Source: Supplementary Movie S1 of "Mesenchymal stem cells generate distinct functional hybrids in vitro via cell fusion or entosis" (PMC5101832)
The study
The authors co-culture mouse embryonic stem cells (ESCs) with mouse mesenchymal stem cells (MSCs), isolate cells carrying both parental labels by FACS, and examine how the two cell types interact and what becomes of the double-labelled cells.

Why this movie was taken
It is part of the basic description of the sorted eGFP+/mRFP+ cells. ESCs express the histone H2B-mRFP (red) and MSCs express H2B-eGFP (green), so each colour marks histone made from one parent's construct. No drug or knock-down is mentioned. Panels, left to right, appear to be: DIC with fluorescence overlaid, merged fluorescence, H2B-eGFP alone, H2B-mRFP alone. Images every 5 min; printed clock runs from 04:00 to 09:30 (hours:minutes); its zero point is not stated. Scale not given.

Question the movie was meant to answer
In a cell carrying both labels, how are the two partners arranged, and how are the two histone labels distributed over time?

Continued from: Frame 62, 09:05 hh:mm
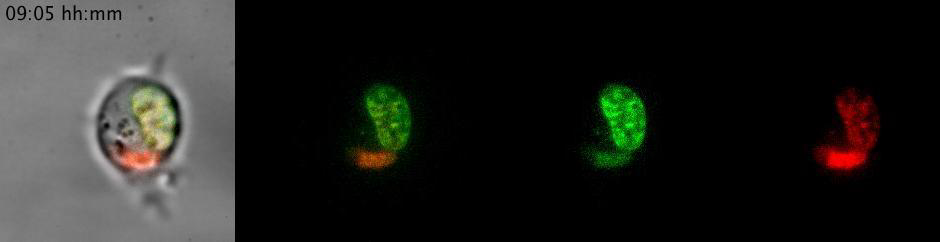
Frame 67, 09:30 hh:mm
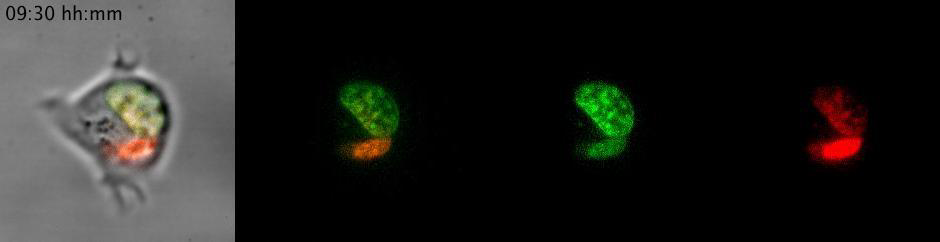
The cell ends the movie stretched from several points. It is nearly round at 09:10, and a process beneath the small nucleus then draws it into a brief taper at 09:15. From 09:20 a knob on the granular-cytoplasm flank lengthens into a thick, pointed extension that is still growing at 09:30, opposed by a forked process beneath the small nucleus and a short one beyond the large nucleus. Ten minutes of growth suggests better grip than most earlier attempts, but stable spreading is untested.

The small nucleus is fuller at 09:10, shrinks and dims in both labels during the 09:15 pull, then partly recovers to about half its face at 08:00, again fitting tilt or defocus. A dark gap separates the nuclei at 09:10 and 09:15 and reopens narrowly at 09:25 before they touch at 09:30. This is strong evidence against nuclear merging, and it shows that the small nucleus's eGFP is not spill from its neighbour.

The large nucleus settles into a half-moon with an eGFP-rich straight edge, and keeps its mRFP when its partner dims. After 5.5 hours, two interphase nuclei share one outline with both labels in each. No vacuole border is seen round the small nucleus, as one is in this study's engulfed ESCs, so a heterokaryon with shared cytoplasm is much the likelier reading. The small nucleus's eGFP share has risen by about two thirds since 04:00, through slow import, mRFP fading or both.

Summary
One cell from the double-labelled fraction carries two separate nuclei, a large H2B-eGFP-rich one (probably MSC-derived) and a small H2B-mRFP-rich one (probably ESC-derived). Most H2B stays with its chromatin for a time, but loose or newly made histone can enter any nucleus sharing the cytoplasm, so label ratios report ancestry and exchange. From 04:00 the cell repeatedly extends and withdraws processes without spreading stably, probably because cortical tension overcomes weak adhesion. Pulls at 04:55, 06:25 and 07:00 deform the cell, but it rounds up within about five minutes or pulls elsewhere. Nuclear shape and brightness often change with these pulls and recover, fitting squeezing, tilt or defocus. From about 05:30 the nuclear pair turns steadily in one direction, forming an L by 08:05. The nuclei nest around 06:45–07:05, ease apart at 07:10, show a dark gap at 09:10–09:15, and touch narrowly at 09:30. Neither nucleus shows division or breakdown, and nucleolus-like gaps and chromatin patches indicate interphase.

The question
The movie answers most of it. Two adjoining nuclei lie within one outline and do not merge for 5.5 hours; the gaps at 09:10–09:15 are the strongest evidence. Both labels are in both nuclei from 04:00: eGFP in the small one is a quarter or more of its mRFP as displayed, and the large one has weaker, patterned mRFP. In the same study's film of engulfed ESCs, each nucleus shows only about 3% of the other label and a vacuole border is visible. Neither holds here, so a heterokaryon with shared cytoplasm, as the authors' caption states, is much likelier than engulfment, though imaging settings may differ. Over time the small nucleus's eGFP:mRFP ratio, compared where mRFP is equally bright, climbs from about 0.28 to 0.46, as slow H2B-eGFP import would produce. The large nucleus's mRFP:eGFP ratio falls over the same hours, so mRFP fading could produce much of both trends. The movie thus shows exchange that has happened, but not its rate, and the initial joining was not filmed.

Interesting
First, the small nucleus's outline grows about 2.4-fold between 04:00 and 08:00, from roughly 570 to 1400 pixels, before shrinking as it tilts or leaves focus. Swelling and decondensation alongside eGFP import are possible, but confidence is low because orientation could explain the area. Calibrated z-stacks, with photoconvertible H2B to remove the fading problem, would test it.

Second, mRFP in the large nucleus becomes more focal: its fine-scale contrast rises about 1.5-fold between 04:00 and 08:15, while the eGFP contrast stays constant, and the two patterns match better. Focus alone should change both. Loss of a diffuse H2B-mRFP pool, leaving histone built into chromocentres, could explain this; glare falling with distance might contribute. Confidence is moderate; Hoechst, H3K9me3 staining and FRAP of the mRFP would help.

Third, the line joining the nuclei first swings back about 30 degrees, then turns about 180 degrees the other way between about 05:20 and 09:30, with the granular cytoplasm following. The turn is certain and fastest around 07:15–08:10. Whether the cell rolls or its cytoskeleton rotates its contents is unknown; surface beads, then nocodazole or blebbistatin, could separate these.

